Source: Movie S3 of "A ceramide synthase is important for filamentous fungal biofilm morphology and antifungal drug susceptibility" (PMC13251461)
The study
The authors compare gene expression in biofilm and planktonic cultures of this filamentous fungus, then delete barA, a putative ceramide synthase gene, and examine biofilm form and response to antifungal drugs.

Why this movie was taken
To follow submerged biofilms live, at higher magnification than whole-biofilm images, before and during treatment with voriconazole, which interferes with ergosterol synthesis. Four panels: top row, reference strain AF293; bottom row, AF293 ΔbarA (gene deleted). Left column untreated; right column given voriconazole (1 µg/mL in the paper), labelled '+ vori' in later frames but not in the first. Grey is transmitted light showing hyphae; green is SYTOX Green, present from the start, a marker of cells with compromised membranes. Only the bottom 30 µm of the biofilm was imaged. The printed clock runs from 16:00 to 20:30, apparently hours:minutes of culture, about 30 min per frame. Treatment is described as starting on 18 h biofilms; the exact frame of addition is not stated. No scale bar.

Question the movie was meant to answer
Do hyphae and SYTOX Green signal change over time in each panel, and if so when, where and how?

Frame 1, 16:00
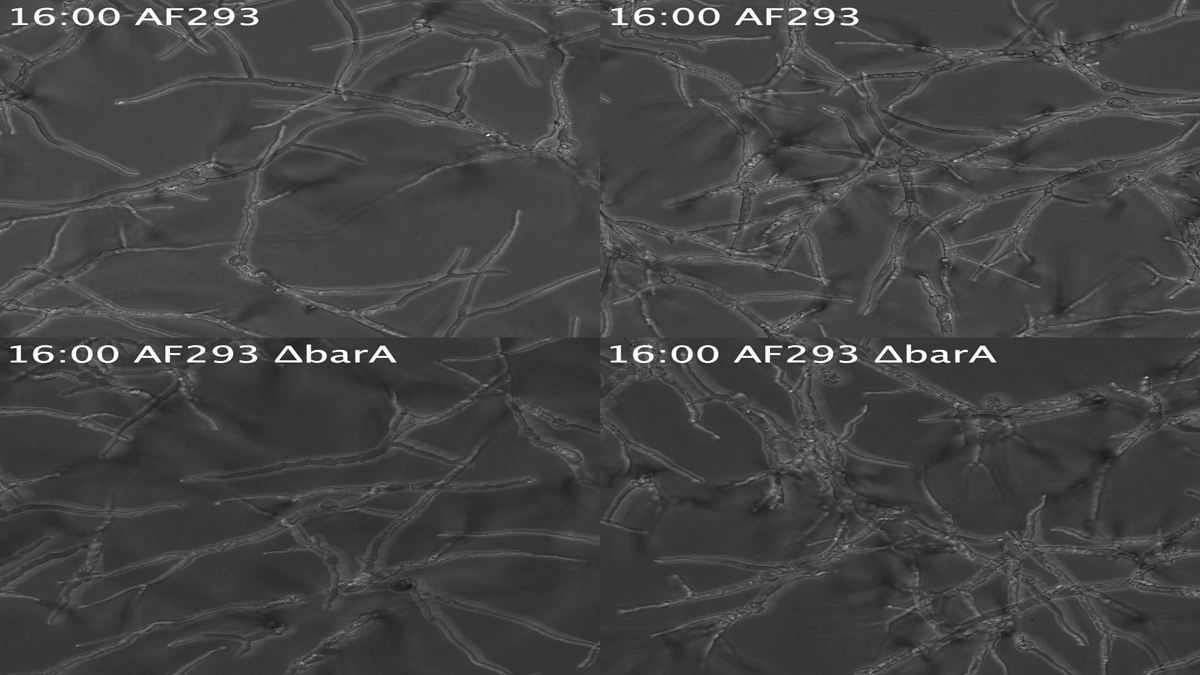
All four biofilms are young, branching mycelia whose membranes still exclude SYTOX Green, since no hypha in either strain shows the dye's nuclear or cytoplasmic staining. The round bodies from which some hyphae radiate are probably the swollen conidia that founded the colonies. Each hypha is a walled tube divided by septa. In filamentous fungi it grows at its tip, where vesicles deliver membrane and wall-building enzymes, while older compartments send out side branches. Tapered free ends and short laterals in every panel fit that mode of growth, though one frame cannot show elongation.

The experiment perturbs two membrane lipids. Voriconazole inhibits Cyp51, the lanosterol demethylase, so ergosterol falls and abnormal sterols build up as cells make new membrane. BarA is a putative ceramide synthase, so its loss should alter sphingolipids, which work with sterols in membrane organisation and, in related Aspergillus, in keeping growth polarised. SYTOX enters and brightens on nucleic acids only once the plasma membrane fails.

The mutant still forms long, polarised hyphae, some with irregular outlines and crowded branches. The fields to be treated already look denser than their controls, before the stated 18 h treatment, so that difference probably reflects local colony density. Later changes should be judged against each panel's own start.

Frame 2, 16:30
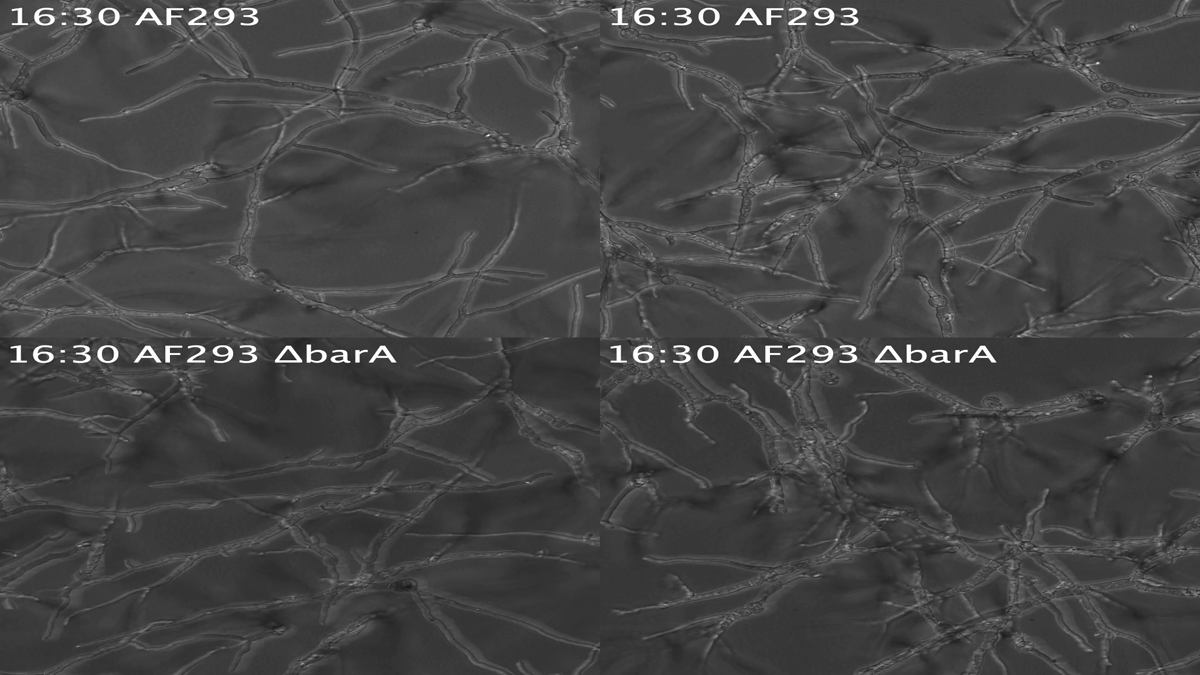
All four biofilms are extending by tip growth, which the first frame could only suggest. Older compartments and branch points keep their positions while free ends advance, as expected if vesicles deliver new membrane and wall at the apex. In the AF293 control, a long leading hypha has lengthened and short laterals have grown out. The round body interpreted as a founding conidium now bears a small new outgrowth, probably another germ tube, which strengthens that identification.

The untreated ΔbarA mycelium also elongates and branches: a thick hypha has sprouted laterals behind its advancing tip, so losing BarA does not block polarised growth or the choice of new growth sites. Two mutant hyphae that faced each other across a gap now meet or overlap; fusion cannot be judged here.

In the fields to be treated, some tips advance modestly in both strains. No SYTOX signal appears anywhere, so growth is proceeding without detectable loss of membrane integrity, giving a pre-treatment baseline if the drug was added at the stated 18 h.

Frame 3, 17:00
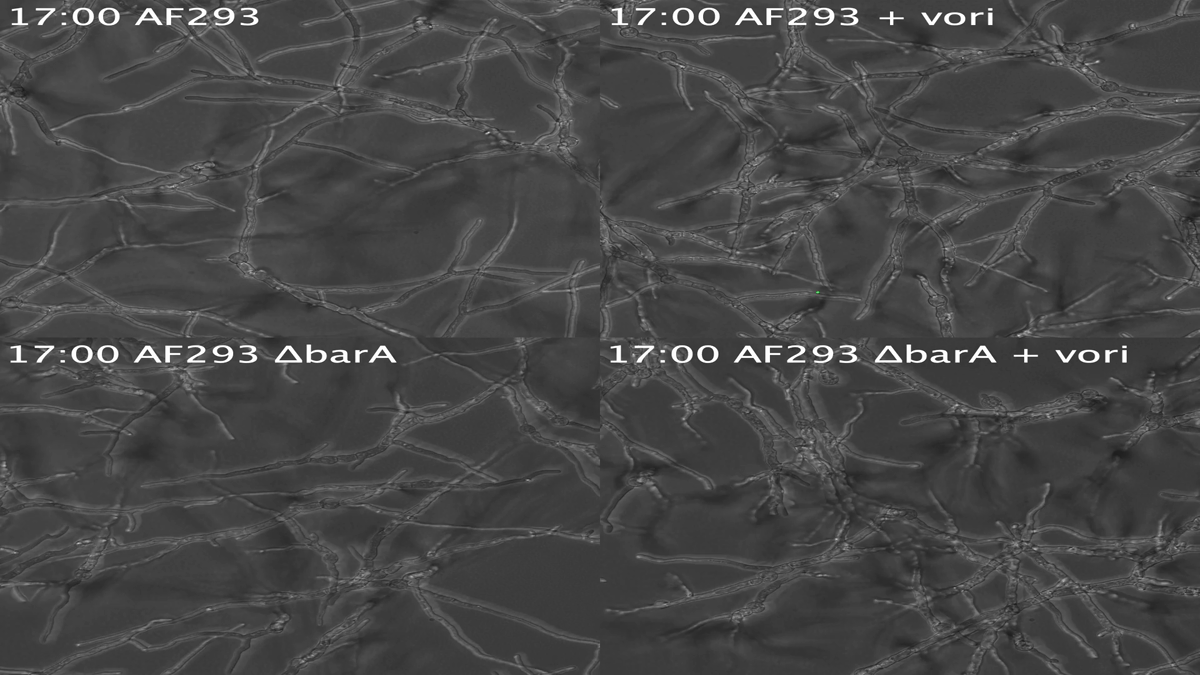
Both untreated mycelia keep extending and branching. In the AF293 control, the outgrowth on the founding conidium has lengthened into a short tube, supporting its reading as a second germ tube, and a nearby hypha has a longer lateral. Untreated ΔbarA hyphae advance at their tips and send out side branches, so they still establish new polarised growth sites without BarA.

The "+ vori" label now appears, so voriconazole may have been added since 16:30, earlier than the stated 18 h, though the label alone cannot fix the time. The treated mycelia keep their form, with small tip advances in ΔbarA and several AF293 tips almost stationary. Cyp51 inhibition should act gradually, because ergosterol already in the membrane must first be diluted or replaced.

One minute SYTOX point appears beside a treated AF293 hypha. It could be a nucleus in a damaged cell or stained debris, and is not yet evidence of drug killing. Treated ΔbarA shows no SYTOX signal.

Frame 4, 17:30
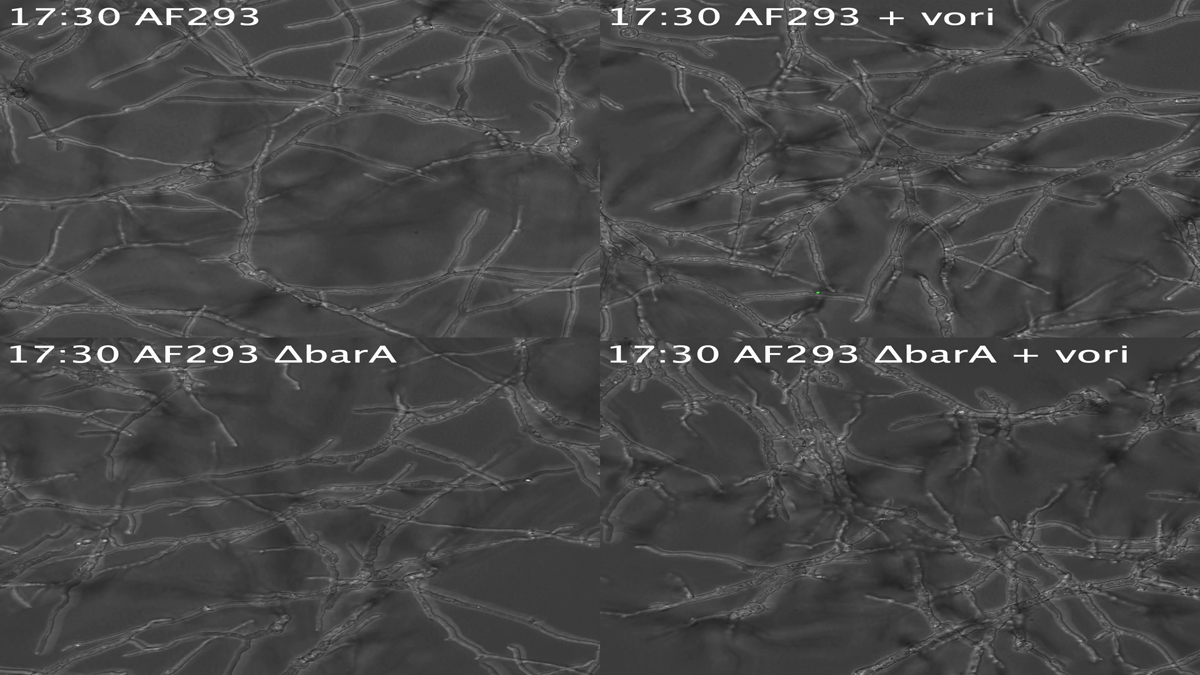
Growth continues in both untreated mycelia and in treated ΔbarA, while membranes stay intact; only treated AF293 lags, and it lagged before the label appeared. In the AF293 control, hyphal tips keep advancing and a short lateral has emerged from an established hypha. Untreated ΔbarA also extends and adds branches.

Treated ΔbarA has not slowed relative to its own start: a blunt branch advances about as far in this half hour as tips in untreated ΔbarA. Short side arms are lengthening from a branch point, and a short hypha whose end was barely forked now carries two distinct diverging arms, so polarity machinery is still building and extending apices there. Another mutant hypha has shifted sideways rather than lengthened.

In treated AF293 several thin free tips gain very little. Ergosterol shortage could hinder secretion at the tip before it breaches the membrane, but these tips already gained little between 16:00 and 16:30, so crowding or nutrients are at least as likely. 

The lone SYTOX point beside treated AF293 persists without spreading, which excludes a one-frame flicker but still fits either debris or a locally damaged cell. Treated ΔbarA remains SYTOX-negative.

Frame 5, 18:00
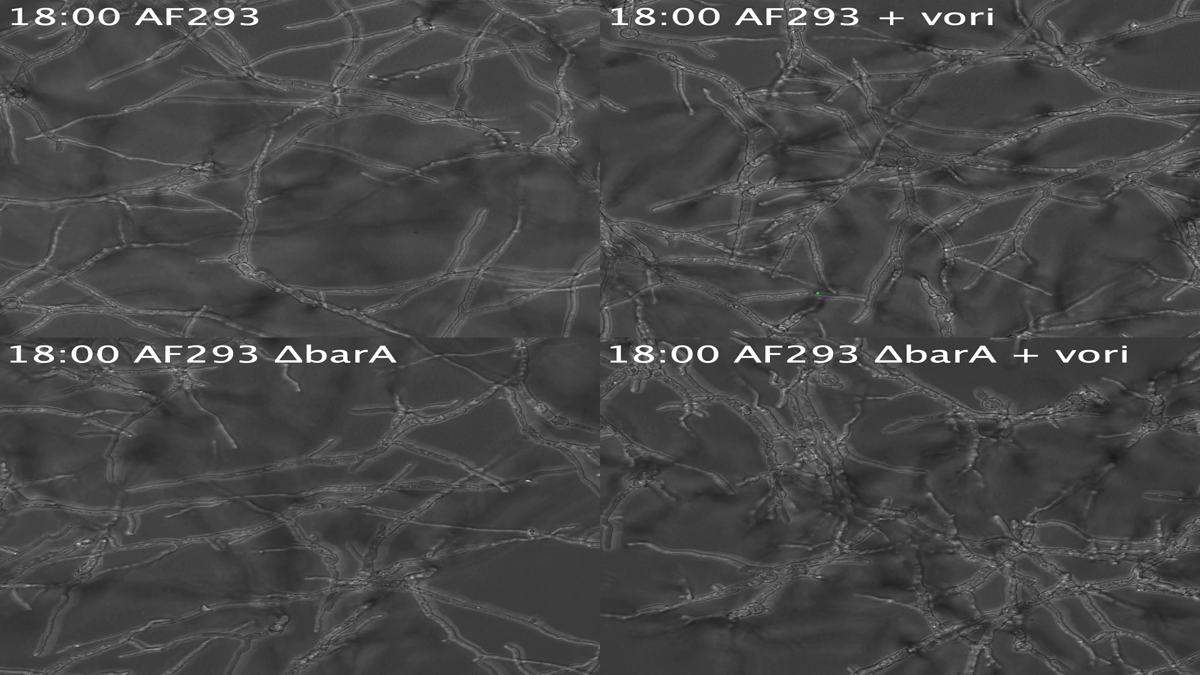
Growth has nearly stopped in three biofilms, including both untreated ones, but treated ΔbarA keeps growing. In the AF293 control, the paired free hyphae entering the large gap keep their tip positions, and nearby laterals gain almost nothing. Untreated ΔbarA lengthens only slightly, at the fine arms behind a branch point. The AF293 stall under voriconazole therefore cannot be credited to Cyp51 inhibition, because its control has also stopped. Local nutrient or oxygen depletion is a plausible shared cause, since submerged A. fumigatus biofilms are known to develop oxygen gradients. Growth may also continue above the imaged 30 µm.

Treated ΔbarA still advances blunt tips, though more slowly than before, and lengthens the short arms at its branch points. New stubs are emerging from older compartments beside a founding conidium. Apical secretion and the choice of new growth sites therefore persist an hour after the label appeared, and no bursting is evident. This field may simply be less depleted than the others, so its continued growth need not be a drug effect.

The single SYTOX point beside treated AF293 stays put without recruiting neighbours, and no other panel shows dye. If the drug is acting, it has not yet caused detectable membrane failure.

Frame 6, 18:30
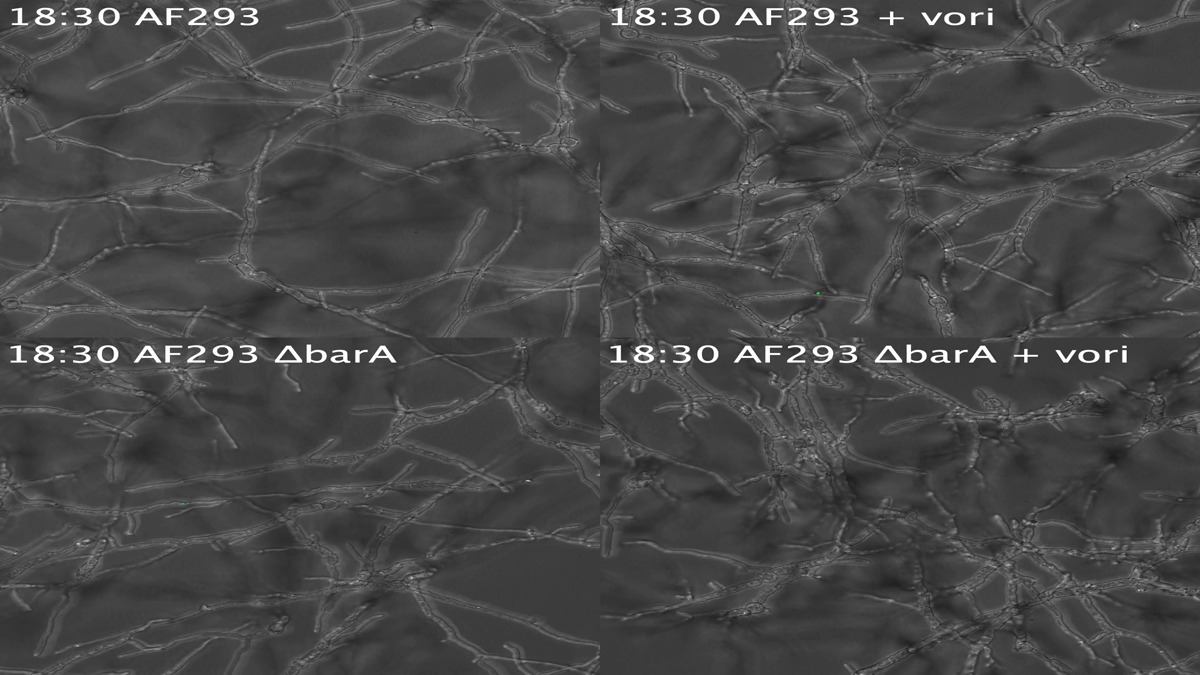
Basal growth is now arrested in both AF293 biofilms and in untreated ΔbarA, while treated ΔbarA continues to extend and branch. In the AF293 control, the paired hyphae entering the large gap and the laterals around it hold their tip positions, and the forked arms of untreated ΔbarA gain nothing measurable. A second half hour of arrest without drug strengthens the case for a shared limit, probably low oxygen or nutrients near the base, over a voriconazole-specific stall in AF293.

In treated ΔbarA, a lateral and a blunt hypha at the side of the field both lengthen, and short stubs around a founding conidium grow out. New membrane and wall are therefore still being laid down at these apices, so sterol depletion could take effect there first.

Treated hyphae of both strains keep their outlines, with no bursting. The SYTOX point beside treated AF293 stays isolated. Barely detectable SYTOX traces appear at two mutant sites: along one untreated ΔbarA hypha, and along a treated ΔbarA hypha near the upper edge of its field. If they persist, they would suggest dye leaking into single compartments, with or without drug.

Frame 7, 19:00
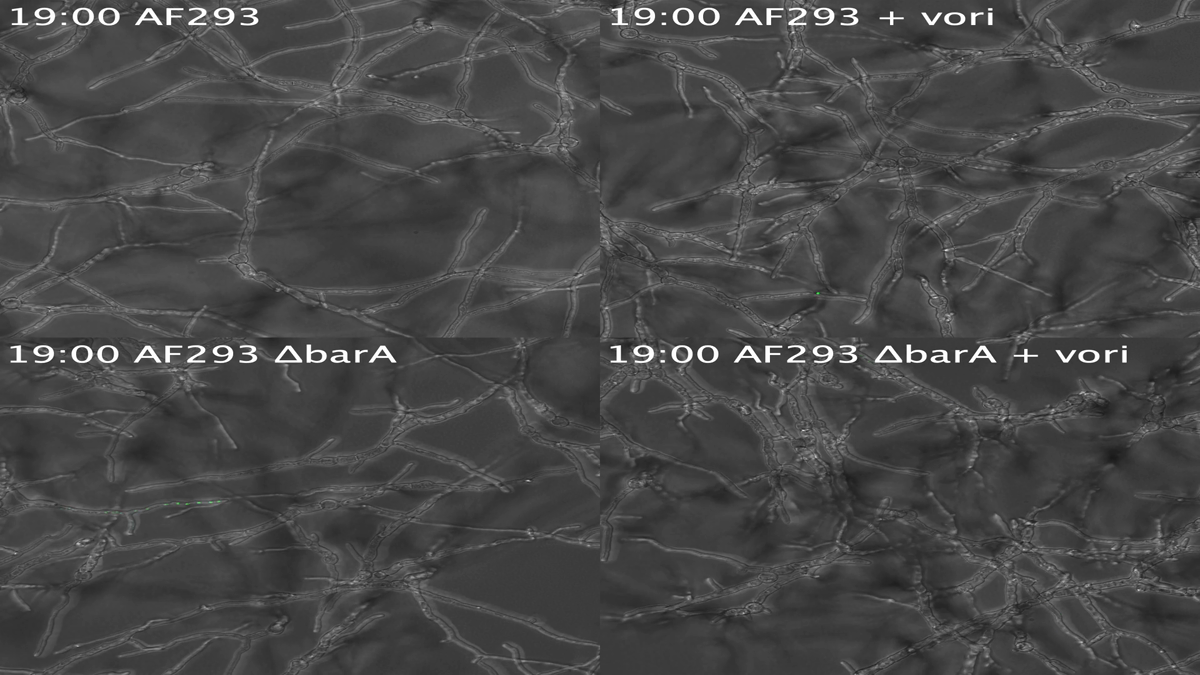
A stretch of one untreated ΔbarA hypha has let in SYTOX. The trace suspected at 18:30 is now a distinct row of points along a thin hypha, as expected when the dye enters a multinucleate cell and binds its nuclei in turn. That supports the earlier suspicion, and the damage needs no voriconazole. Neighbouring hyphae stay dark. In A. fumigatus, Woronin bodies plug the septal pores beside a damaged cell (PMC6078979), which could contain the injury here, although no septum can be resolved at its limits. Altered sphingolipids may make mutant membranes more fragile, but one hypha could also die from age or local starvation.

Tips hold their positions in both AF293 biofilms and in untreated ΔbarA. Treated ΔbarA is again the exception: blunt branches advance, and several short outgrowths now radiate from the compartments around a founding conidium. Blocking Cyp51 has not stopped polarised growth there.

Treated AF293 keeps only its isolated SYTOX point. In treated ΔbarA the faint trace near the upper edge persists, far weaker than the untreated row. About two hours after the label appeared, membrane failure under voriconazole is therefore marginal at most.

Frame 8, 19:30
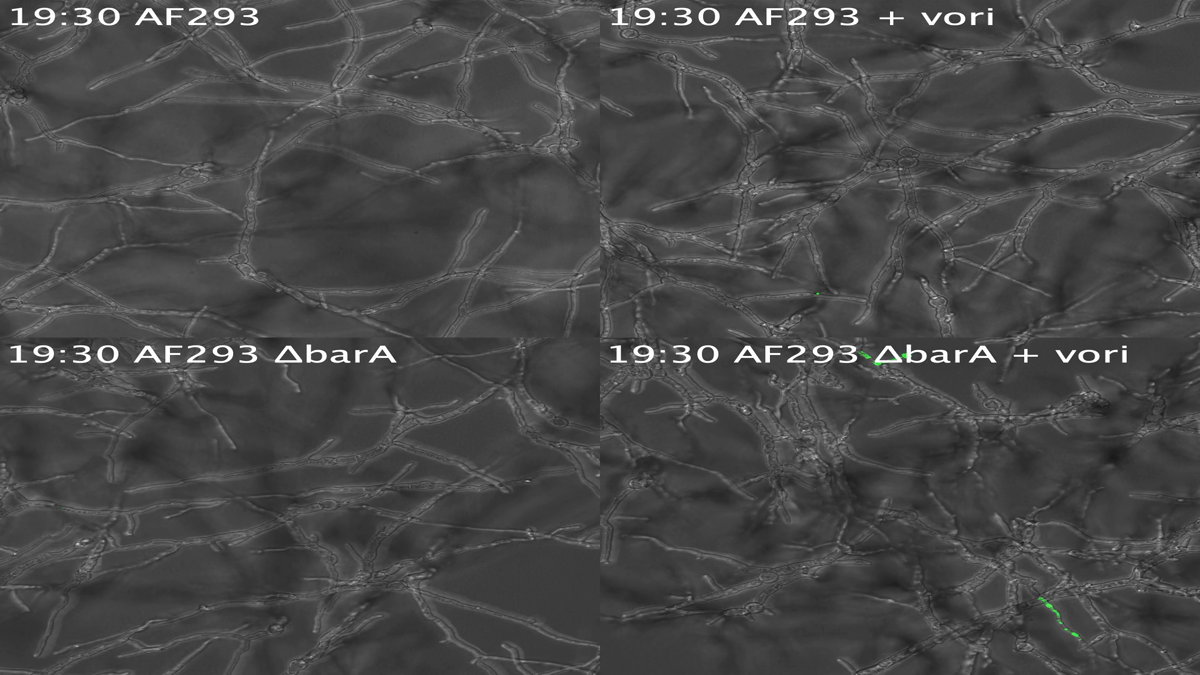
Voriconazole-treated ΔbarA hyphae are now losing their membrane barrier, the first strong SYTOX entry in this biofilm. Within half an hour, a slender stretch near a dense branching centre and another group at the field's upper edge have become brightly stained; the upper group lies where a faint trace had lingered since 18:30. Both hyphae were already in place and dark or nearly so, so the dye marks failure here rather than dead cells drifting in. Bright clumps joined by fainter signal suggest dye on several nuclei and on nucleic acid in the cytoplasm. Most neighbours stay dark, so failure strikes individual hyphae or compartments. Other mutant tips and side branches are still lengthening, so death and growth coexist in one mycelium.

Sterol depletion combined with altered sphingolipids could weaken the membrane beyond what either does alone, and treated AF293 still has only its isolated point. In other work wild-type hyphae survived at least 2.5–3 h of voriconazole (PMC6078979), so AF293 may only be later.

The SYTOX row in untreated ΔbarA has almost gone, although that hypha keeps its place and outline. Its nucleic acid may have degraded or leaked out, or a partial leak may have resealed. Tips elsewhere stay arrested.

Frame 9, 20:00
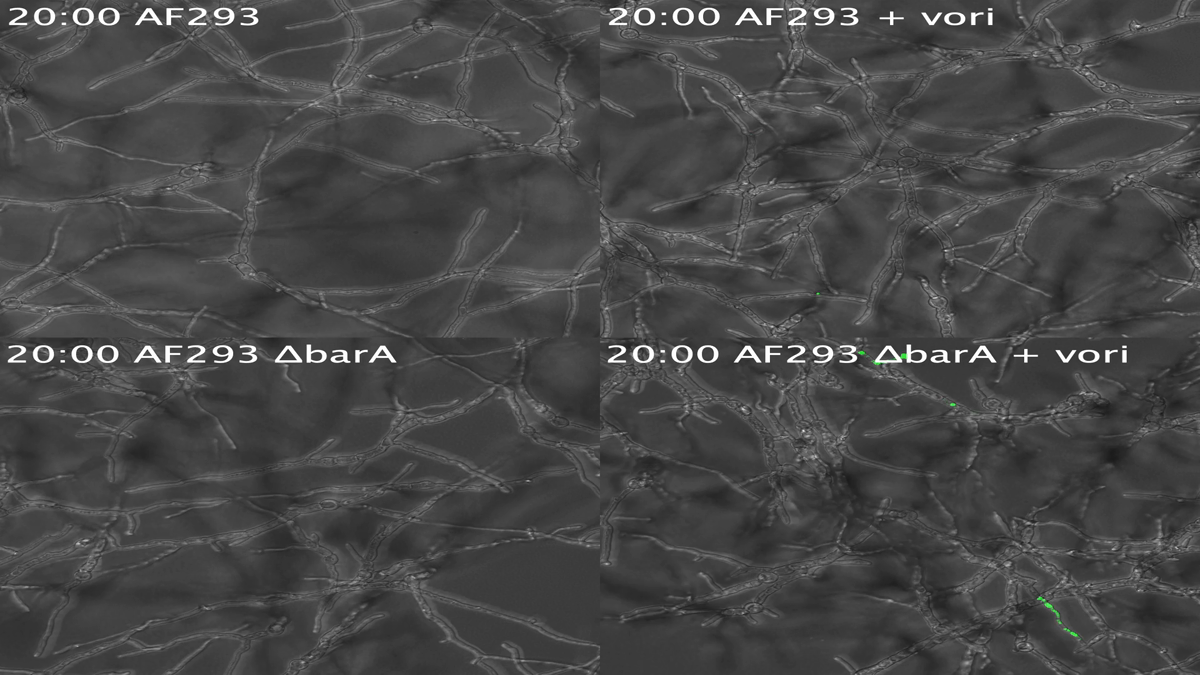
Membrane failure in voriconazole-treated ΔbarA is persisting and has reached one more site. The stained stretch near the dense branching centre and the group at the upper edge both hold their positions along hyphae that were there before they stained. A new SYTOX point lies farther along what looks like the hypha leading away from the upper group. It may be a nucleus in another compartment of that hypha, or a separate injury.

The first stretch has neither lengthened nor visibly changed. Its fixed limits and dark neighbours suggest containment, possibly by plugged septal pores.

Other treated ΔbarA branches are still extending, including a pair of short side arms from one branch point, at less than half the rate seen before 17:30. One blunt hypha at the side of the field has nearly stopped, and its apex now ends in a bright rounded knob without SYTOX entry. That could be a swollen or distorted tip whose membrane still holds, or the tip bending out of focus.

Treated AF293 keeps only its old point, and both untreated biofilms lack clear signal, with their tips arrested. That contrast fits greater drug sensitivity without BarA, but the sites remain few.

